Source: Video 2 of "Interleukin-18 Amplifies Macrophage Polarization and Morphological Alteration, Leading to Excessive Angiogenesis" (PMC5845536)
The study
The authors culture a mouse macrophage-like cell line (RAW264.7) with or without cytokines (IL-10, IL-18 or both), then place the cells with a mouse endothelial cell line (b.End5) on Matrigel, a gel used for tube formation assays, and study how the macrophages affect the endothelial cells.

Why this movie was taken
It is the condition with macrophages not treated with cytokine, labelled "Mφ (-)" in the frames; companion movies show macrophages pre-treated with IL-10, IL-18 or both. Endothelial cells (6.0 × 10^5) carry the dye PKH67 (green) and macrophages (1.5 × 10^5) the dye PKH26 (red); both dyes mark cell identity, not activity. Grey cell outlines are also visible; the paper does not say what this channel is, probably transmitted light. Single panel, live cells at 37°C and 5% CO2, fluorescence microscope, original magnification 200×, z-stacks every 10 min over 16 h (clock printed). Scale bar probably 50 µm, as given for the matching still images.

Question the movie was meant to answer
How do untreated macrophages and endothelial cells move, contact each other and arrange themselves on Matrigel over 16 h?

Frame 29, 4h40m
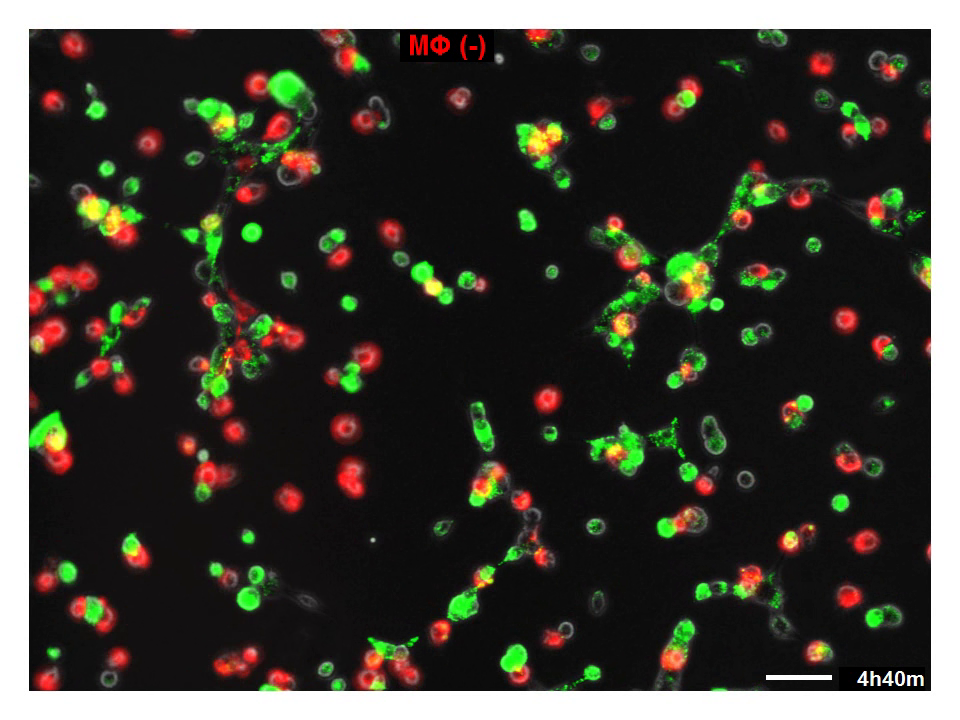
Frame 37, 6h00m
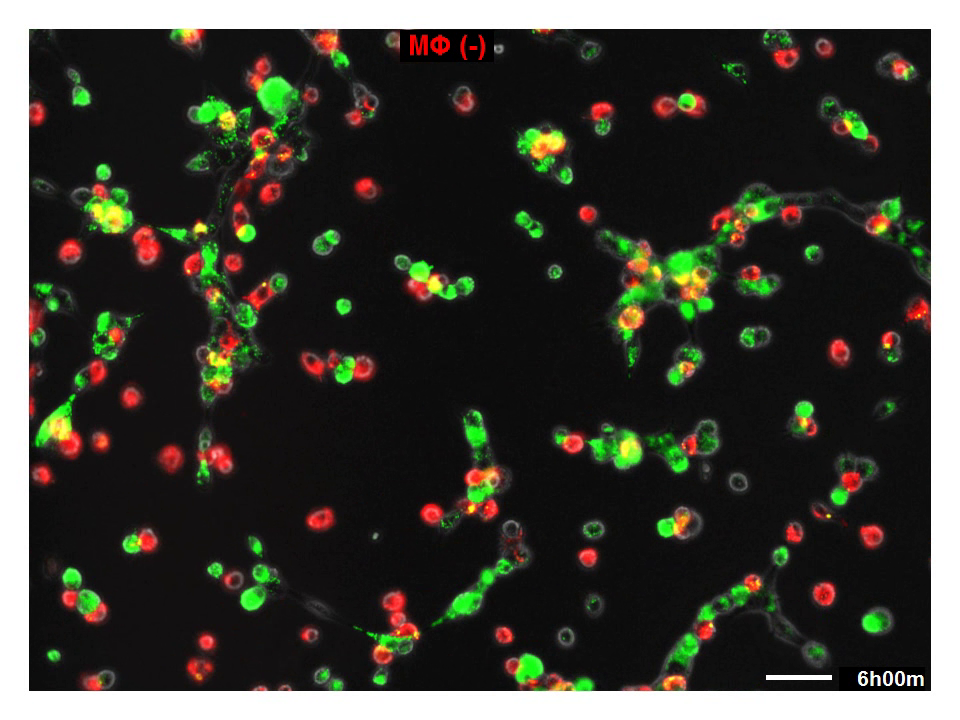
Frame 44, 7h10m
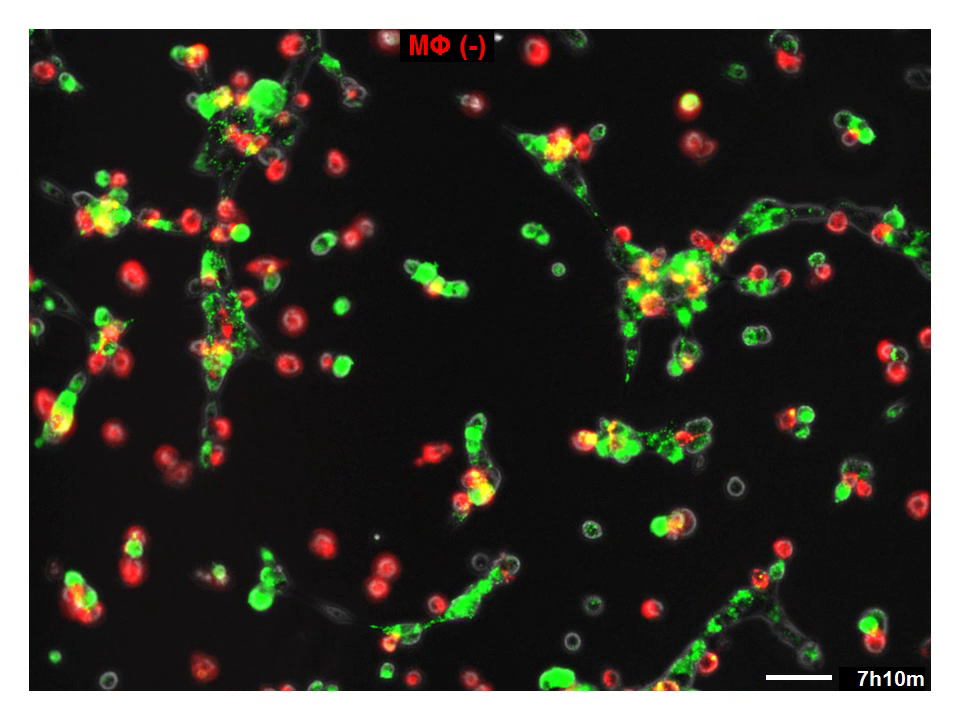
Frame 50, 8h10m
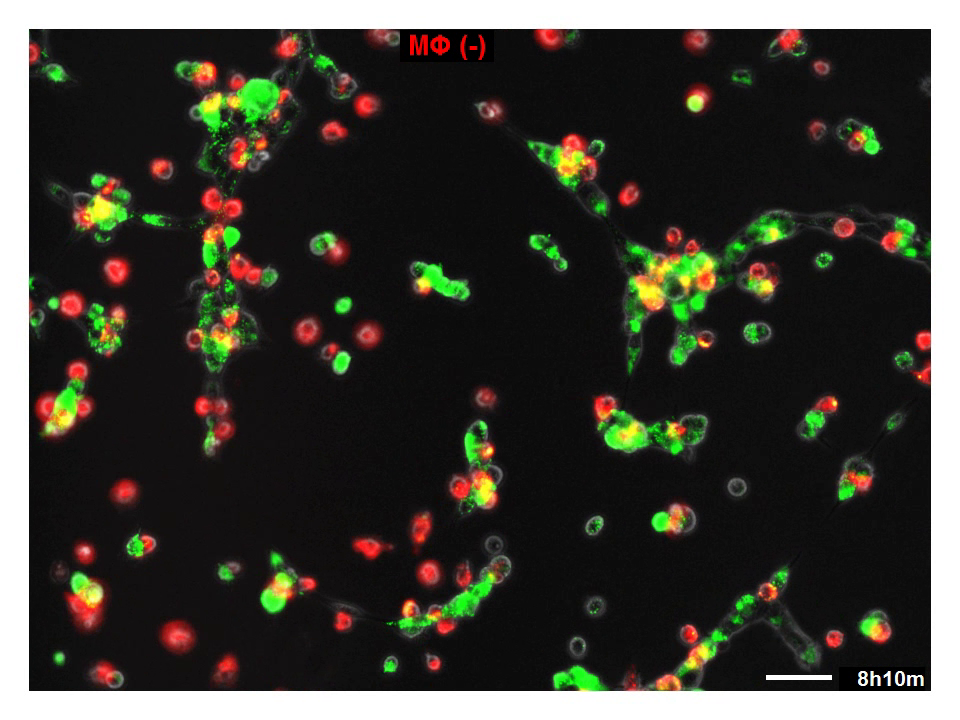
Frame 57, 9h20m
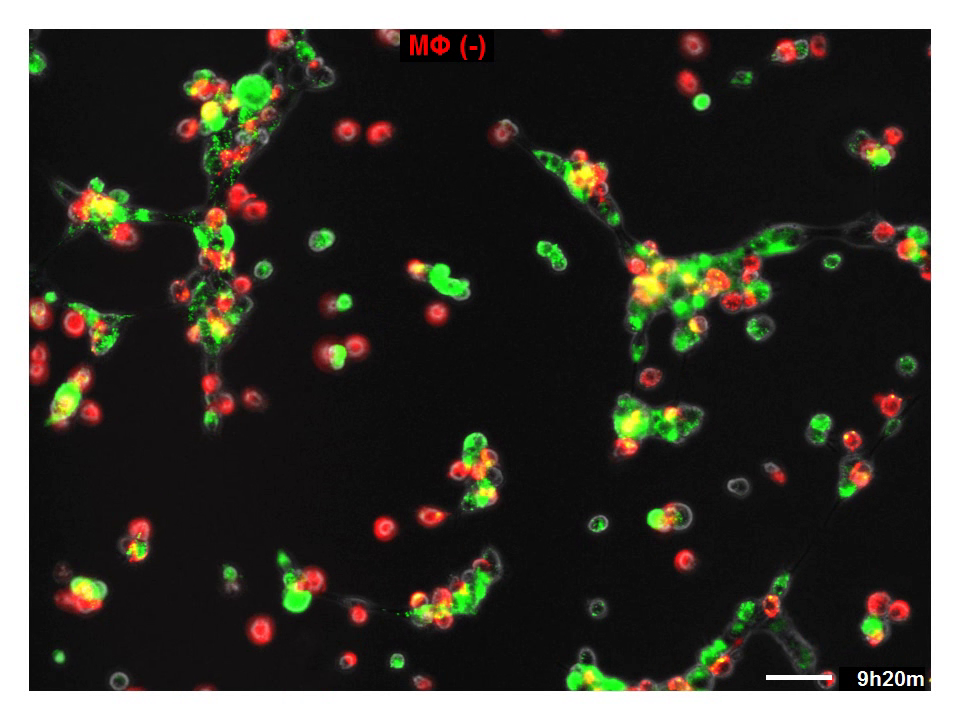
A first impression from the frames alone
Two unconnected groups drift apart, each toward its nearest contracting mass. Seen: the weakly labelled PKH67 doublet shows no visible process, yet creeps toward the upper-left cord by roughly 20 µm from about 4h to 16h. The central clump creeps the opposite way, toward the hub, by roughly 30 µm. Both values are estimated by eye from the contact sheets. Opposite directions rule out simple stage drift. Inference: the masses may be dragging the gel itself, with poorly spread cells acting as passive markers, and a zone of divergence opens midway. This would be in-movie evidence for the gel tension that the notes only presume. Known: endothelial cells deform Matrigel during network formation. One unlabelled oval body on the right shifts slightly away from the hub, so the pattern is not uniform.

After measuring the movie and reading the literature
Stray cells drift apart across one gap
In one gap of the gel a loose pair of endothelial cells and a small clump creep in opposite directions, each toward its nearest large cell mass, but only 35 of 76 loose bodies in four movies moved toward their nearest mass, so whether the gel drags them is untested.

When contractile cells gather on Matrigel, the soft gel can move with them. Does this movie show that? The deciding tests, beads in the gel and myosin inhibition, cannot be run here, and the test for a general pull toward masses came out against it.

The motion is real for both named groups. The faint endothelial doublet moved about 24 µm left and up between 4 h and 16 h. The central clump moved about 18.5 µm right and up from 10 h to 16 h; before that it was a chain still gaining a cell. Opposite directions exclude stage drift, and rotation and scale models predict nothing.

The gap is somewhat special. Six of six tracked bodies there move apart, and a blind scan puts the strongest outward zone of this movie on it, p 0.017 to 0.075 at 150 px and above. But there is no signal at 130 px, and correction for four movies removes significance. The bodies were not all tracked at once: five overlap early, fewer later. Doublet and single move together, partly from image jitter shared by cells over 400 px apart. The hub's near edge draws back while the clump follows, though it had moved outward earlier.

A general pull is not seen. In four movies 35 of 76 bodies moved toward their nearest mass, and in this movie 8 of 19. An added pull of half the doublet's rate would have been found every time. A local pull is not excluded: cells absorbed into masses are lost to tracking, and a tearing gel may move in patches. The three companion movies show no such zone, but the scan would find a flow of this speed in only 13 to 22% of trials there, so their silence says little.

The cells are not inert markers: the doublet blebs and rotates, and the clump has processes and carries crawling macrophages. Slow wandering that diverges in one gap is my best account, about 50%, with local gel drag about 38%.

The source paper shows this movie as stills (Supplementary Figure 7A) and the same co-culture by electron microscopy, with ridges on the gel that have several possible causes (Supplementary Figure 8). It discusses neither. Gel features moving with cells as holes widen are published (PMC6834294), as are beads drawn under endothelial networks (PMC6327038). Only the macrophage setting would be new, so interest is low.

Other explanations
1) Local gel drag by contracting masses (about 38%). For: 6 of 6 gap bodies, scan p 0.017 to 0.075 at 150 px and above; doublet and single fluctuate together (0.4 to 0.58 at lags of 3 to 12 frames); the upper-left mass centroid moves 147,189 to 125,165 px, and the hub's left edge goes back from 540 to 588 px while the clump moves right; electron micrographs of this condition at 4 h show thin ridges on the gel around cells, which may be tension wrinkles, cell threads or drying artefact. Against: no general pull; p 0.82 at 130 px; no p survives correction for four movies; near pairs correlate 0.34 and far pairs 0.24, so much of the pair correlation is shared jitter; mass positions depend on cells joining; the hub edge also moved outward earlier (586 to 523 px, frames 25 to 49). 2) Directed crawling toward masses (about 8%). For: blebs and processes. Against: no general bias. 3) Macrophages moving the doublet as sole cause (about 3%): it also moves left with no red cell within 18 px (-0.37 px/frame, 57 frames; -0.53 in contact, 15 frames). 4) Stage drift or scale change (about 1%): opposite directions and failed fits.

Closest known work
Nearest: PMC6834294 (opened): several cell types on Matrigel form a network by contraction, features in the gel are tracked, and cells move with nearby gel as holes enlarge. Same: opposite movement across a widening hole is what that mechanism predicts. Differs: gel features were tracked and myosin inhibited; here only living stray cells, with macrophages. PMC6327038 (opened): beads in Matrigel are recruited beneath endothelial networks, permanently; on crosslinked gel bead paths are short and random. Differs: beads, no macrophages. PMC10797481 (opened): matrix displacements on synthetic fibres direct endothelial cells to extend and migrate toward each other. Left as new: only the macrophage co-culture setting, and that only if drag is real.

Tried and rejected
The first blob tracker failed on the white frame border; rerun with it masked. A first count of seven gap bodies (scan p 0.013) counted one body twice; after joining fragments it is six, p 0.023. In the main movie the cosine to the mass gradient was 0.33 (p 0.048), but masses borrowed from another movie gave 0.34, so field geometry explains it. The red-cell control there included the printed red label and was dropped. Cumulative common drift rested on few tracks and was not used. My first draft treated the companion movies as evidence against drag; the power check showed the scan is too weak for that at the speed seen here.

